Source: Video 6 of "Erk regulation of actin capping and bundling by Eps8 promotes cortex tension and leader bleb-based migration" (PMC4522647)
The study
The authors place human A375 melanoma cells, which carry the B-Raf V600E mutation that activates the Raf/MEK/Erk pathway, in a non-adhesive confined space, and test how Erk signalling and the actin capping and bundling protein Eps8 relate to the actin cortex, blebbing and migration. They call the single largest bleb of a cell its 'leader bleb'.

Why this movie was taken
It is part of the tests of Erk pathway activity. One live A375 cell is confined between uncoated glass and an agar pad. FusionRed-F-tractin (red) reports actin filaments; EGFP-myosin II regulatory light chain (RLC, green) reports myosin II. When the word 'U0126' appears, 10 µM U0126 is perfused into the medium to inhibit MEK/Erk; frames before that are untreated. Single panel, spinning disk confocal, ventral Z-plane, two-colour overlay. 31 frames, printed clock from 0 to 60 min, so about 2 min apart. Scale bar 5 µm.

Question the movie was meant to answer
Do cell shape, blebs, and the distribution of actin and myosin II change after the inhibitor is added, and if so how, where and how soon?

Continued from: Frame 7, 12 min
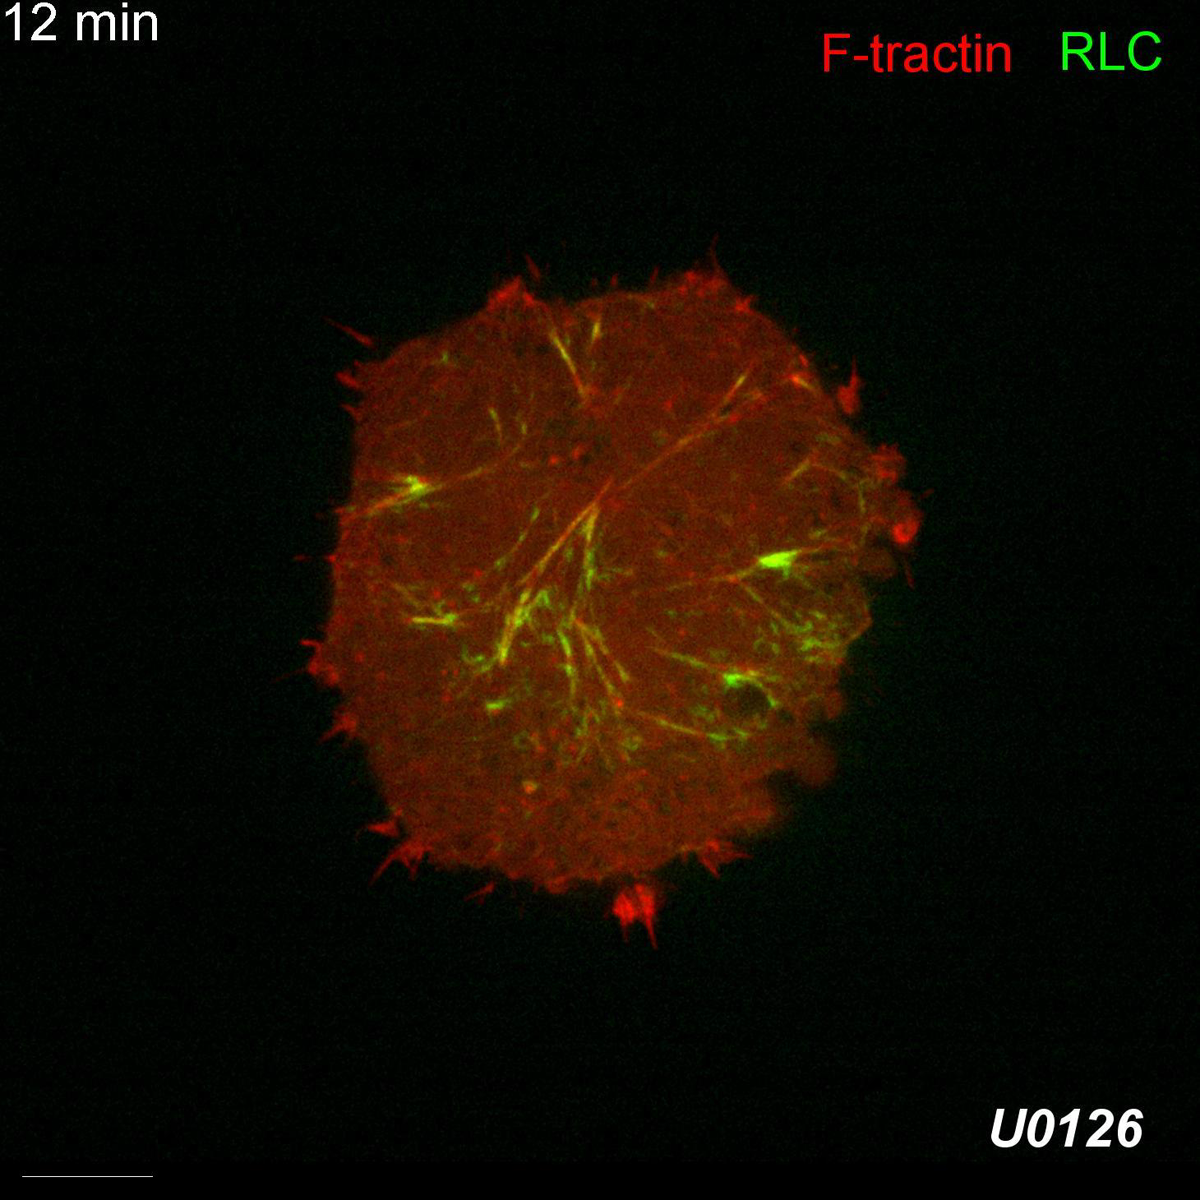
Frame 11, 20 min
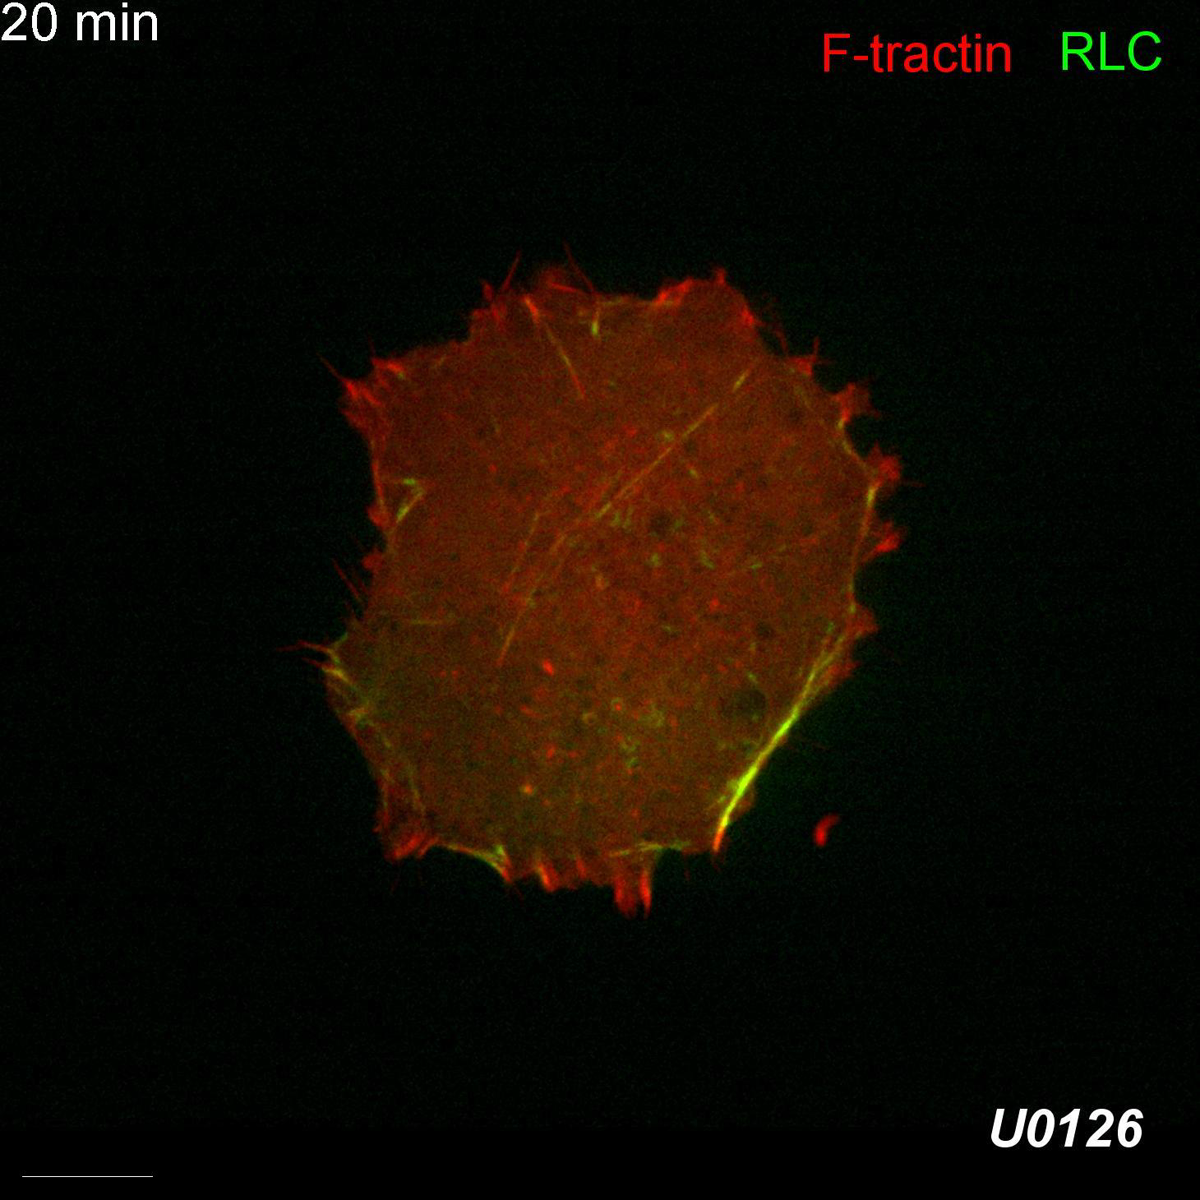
The cell has stopped large-scale blebbing and is losing actomyosin from its ventral interior while assembling it at the edge. RLC falls steadily in the central bundles, the bright foci and around the inclusion from 14 min. By 20 min only one long diagonal fibre persists, thin and RLC-poor. Small blebs have not quite ended: soft, RLC-poor bulges of about 1 to 3 µm appear on one flank and beside the former neck at 14 min, at the far end at 16 min, beside the former neck again at 18 min and at the far end at 20 min, each gone by the next frame. Pressure therefore still finds weak spots, but no bleb grows.

An actomyosin cable about 10 µm long appears along the straightened edge at the former neck by 18 min and brightens. It is probably bearing tension, so myosin II can still assemble and the loss is local, not global.

Elsewhere the margin becomes scalloped, with RLC along inward-curving arcs between F-tractin-rich tips. Several tips, notably on the lower edge, hold position from 12 min, favouring retraction fibres or anchored contacts over freely growing filopodia. Such pinning suggests the cell now grips the glass, though no adhesion marker confirms it.

The loss of large blebs 14 min after U0126 appeared fits Erk dependence. Loosened confinement remains possible, but an untreated, unconfined A375 cell on bare glass in a companion recording stays small, round and blebbing, so looser confinement alone does not readily explain this contact-anchored shape.

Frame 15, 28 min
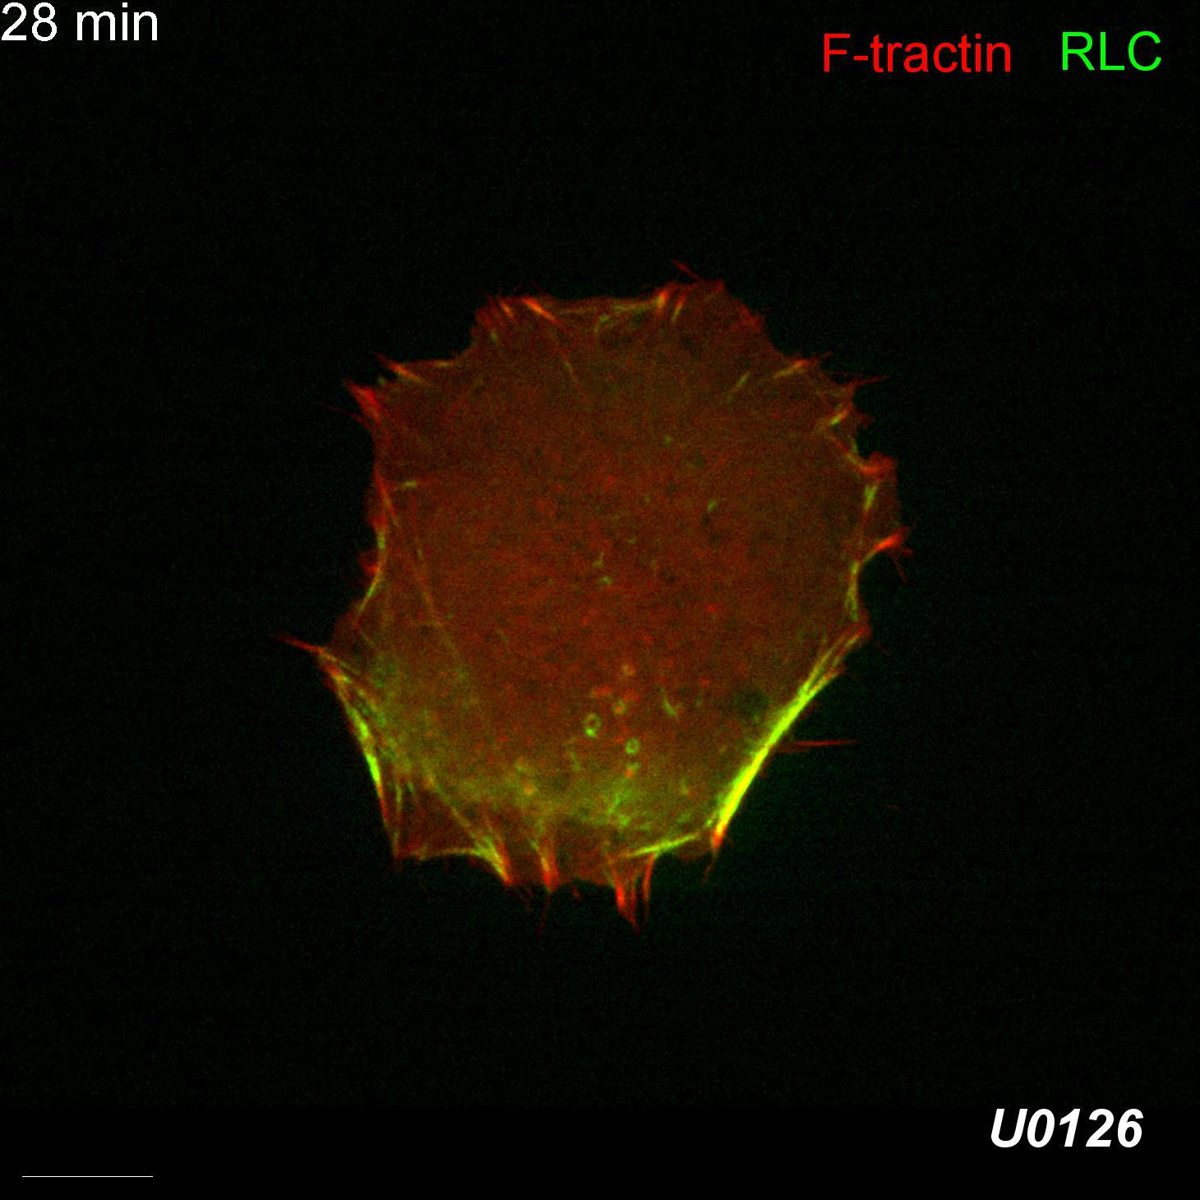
The cell is polarising its contractile machinery without moving or blebbing. Myosin II builds up in the third of the body next to the former neck: the neck cable thickens, RLC bundles strengthen along the opposite flank from 24 min, and by 28 min a mesh-like RLC band links the two sides. Myosin is therefore returning to part of the interior. Bleaching cannot explain a gain, though a tilted ventral surface could exaggerate the asymmetry.

Elsewhere the last diagonal fibre disassembles, shortening from its inner end to a stub near the margin by 26 min. A faint new actin fibre runs inside the flank that is gaining myosin. Rings under 1 µm, bearing RLC and F-tractin, become clear in and just inward of the band; they may be actomyosin-coated vesicles.

Spikes and scalloped arcs largely hold position, strengthening the case for anchorage. The pattern resembles the contractile rear of adherent cells, but no opposite front advances. Myosin II still assembles under U0126, so bleb loss is not simply loss of myosin.

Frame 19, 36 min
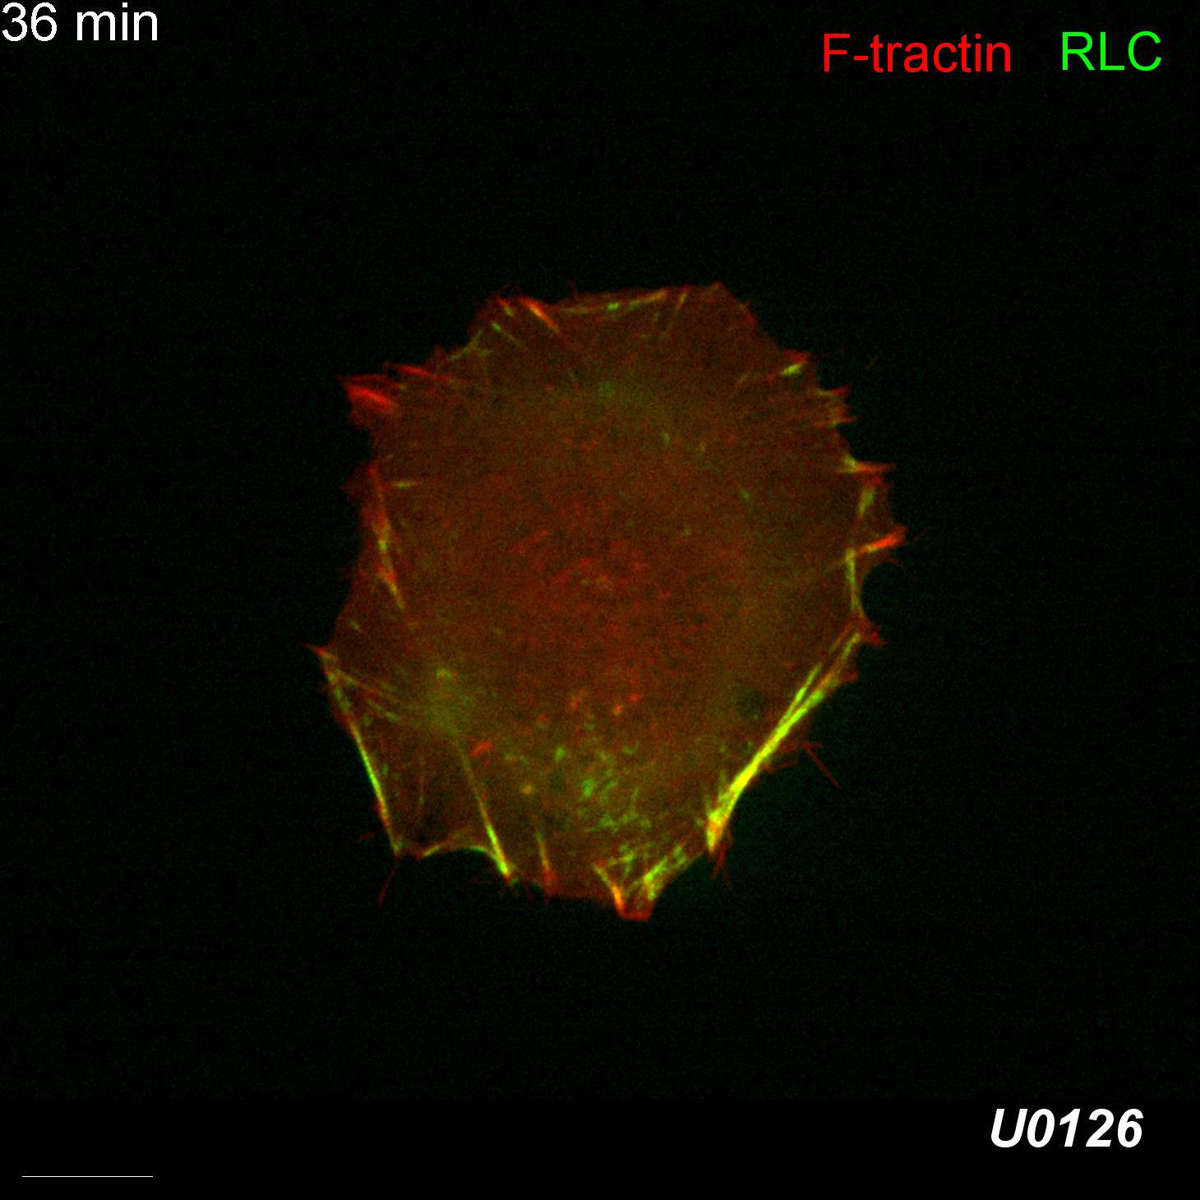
The cell is reorganising its polarised myosin II into discrete fibres pinned at the margin, without moving and with almost no blebbing. The RLC band that linked the two sides at 28 min breaks up: on the flank away from the neck cable it withdraws inward to a diffuse patch, leaving an RLC-poor corner spanned by straight actomyosin fibres. Nearer the cable, an RLC clump peaks around 30 min, then disperses into short ribbons. The cable persists but splits into strands, so tension is probably shared across several bundles.

The flank fibre first seen at 28 min gains RLC by 30 min, then shortens from its inner end to a stub near its marginal anchor, much as the diagonal fibre did. The vesicle-like rings largely lose RLC and fade.

Thin cytoplasm fills some concave margins and appears outside part of the cable, suggesting slight local spreading between contacts. One soft bulge about 1 µm across appears on the lower margin at 34 min and is gone by 36 min; it may be a minute bleb. Thirty minutes after U0126 appeared, this contact-anchored state without large blebs is sustained but dynamic; whether Erk inhibition or altered confinement maintains it remains unresolved.

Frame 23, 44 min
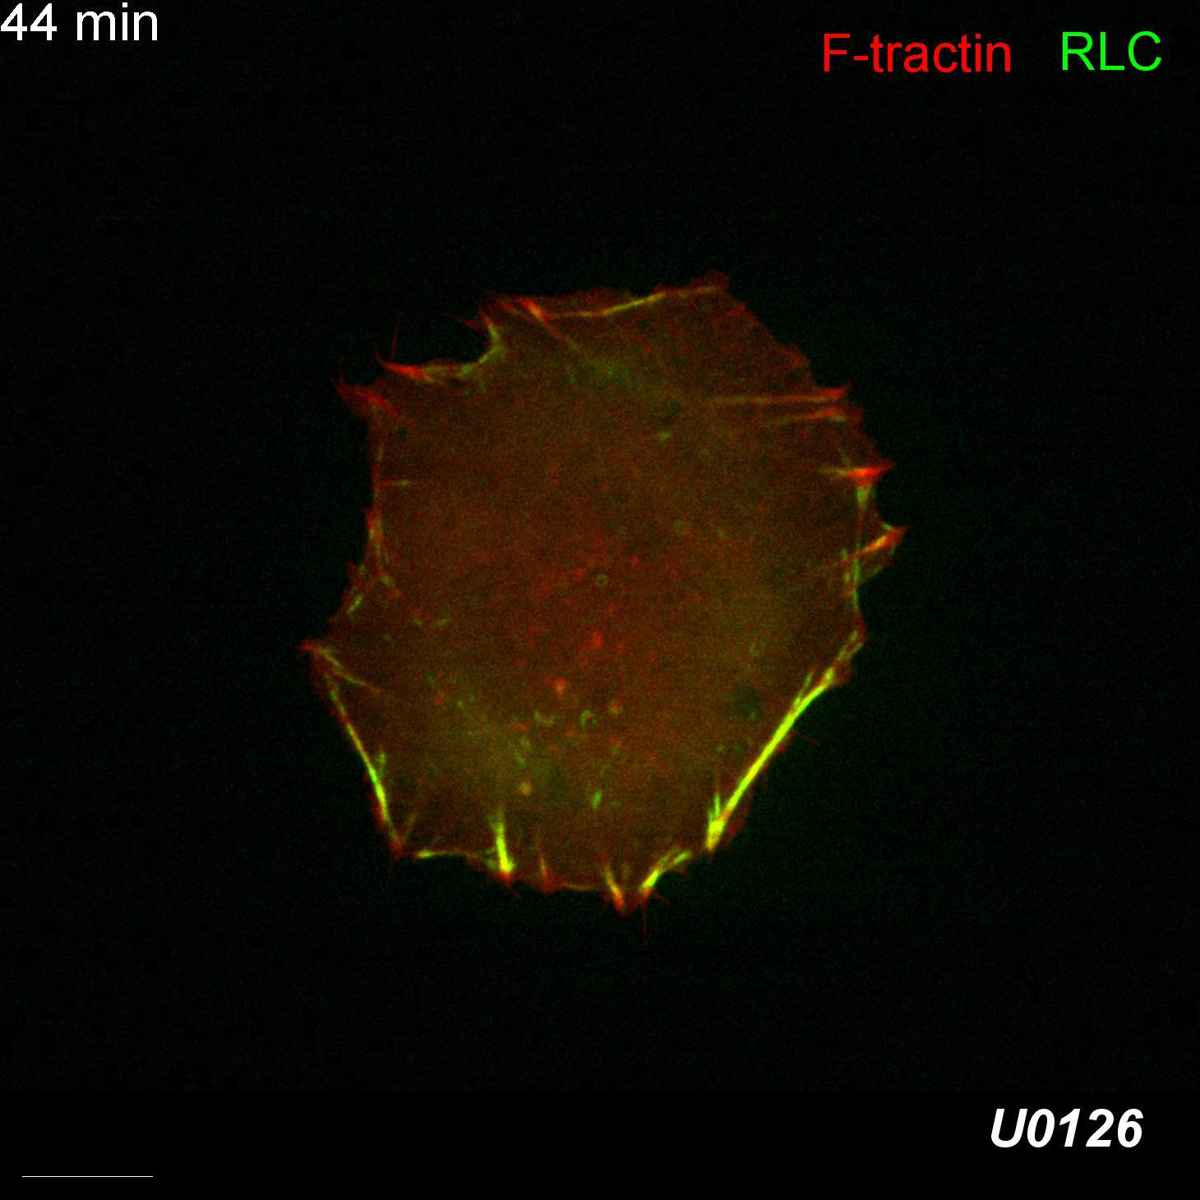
The cell is stripping myosin II from its ventral interior again and concentrating it in short, margin-anchored bundles, still without blebs or net movement. RLC ribbons near the neck cable thin out from 38 min and are nearly gone by 44 min. The diffuse patch on the opposite flank brightens into a focus at 38 to 40 min, then disperses. As it disperses, the fibre linking it to the margin shortens from its inner end to a thick, RLC-rich stub, probably because it lost its inner attachment. The cable's strands have drawn together, so its splitting was temporary.

At the end opposite the cable, the margin retracts between two spikes into a deep notch lined by actomyosin, suggesting that contraction is pulling membrane in between fixed contacts. Nearby, long, mostly RLC-poor actin fibres extend inward from the flank by 42 min, so actin assembly also continues. Ring-like structures with RLC, which the last note described as fading, are clear again.

Thirty-eight minutes after U0126 appeared, contractility persists without producing blebs, though the drug's role remains unproven.

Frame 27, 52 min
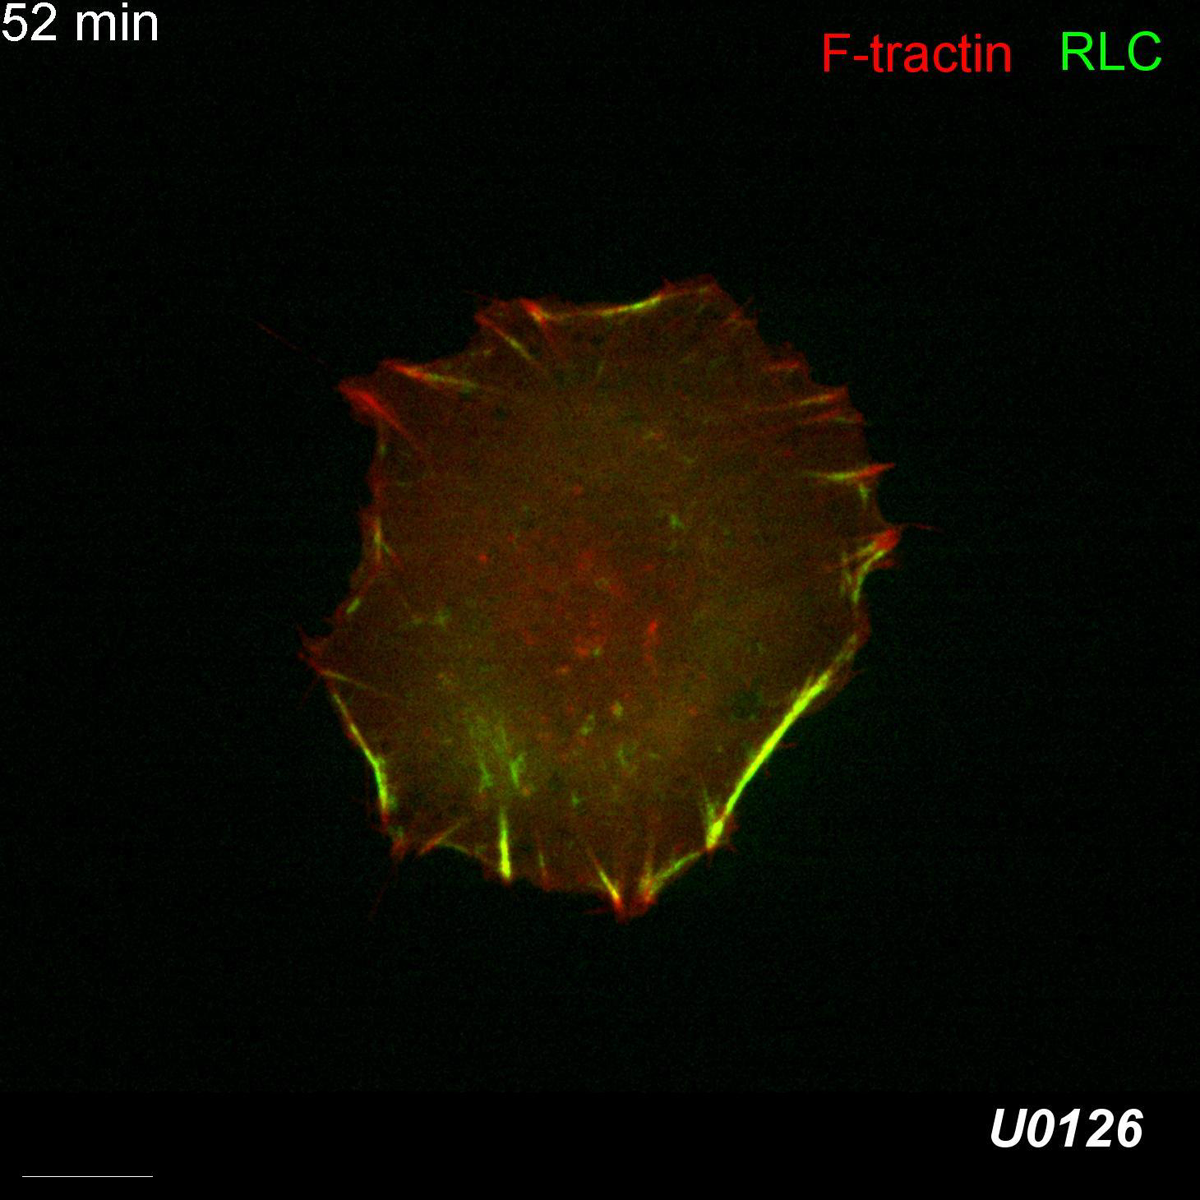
The cell is rebuilding myosin II inside one flank while re-extending its edge locally, still without blebs or net movement. Just inward of the thick stub described at 44 min, diffuse RLC thickens at 46 min, becomes a mesh by 48 to 50 min and separates into short ribbons by 52 min. Myosin is probably reassembling into filaments and bundling with actin, so the interior loss was again temporary. RLC beneath the opposite end instead scatters into small spots and largely fades.

The notch at that end fills with thin, RLC-poor cytoplasm by 48 min and its actomyosin lining disappears. This smooth, low advance between fixed spikes suggests actin-driven spreading as contraction relaxes there. The relaxation is confined to the notch, because the neighbouring marginal arc gains RLC through 50 to 52 min. Around it, fibres keep F-tractin-rich tips but carry RLC farther inward, resembling stress fibres whose adhesion-anchored ends exclude myosin.

The neck cable holds steady. Fine F-tractin projections come and go within two minutes, probably filopodia alongside the more stable spikes. The leader bleb has now been absent for 40 min, and the margin essentially bleb-free for about 30 min.

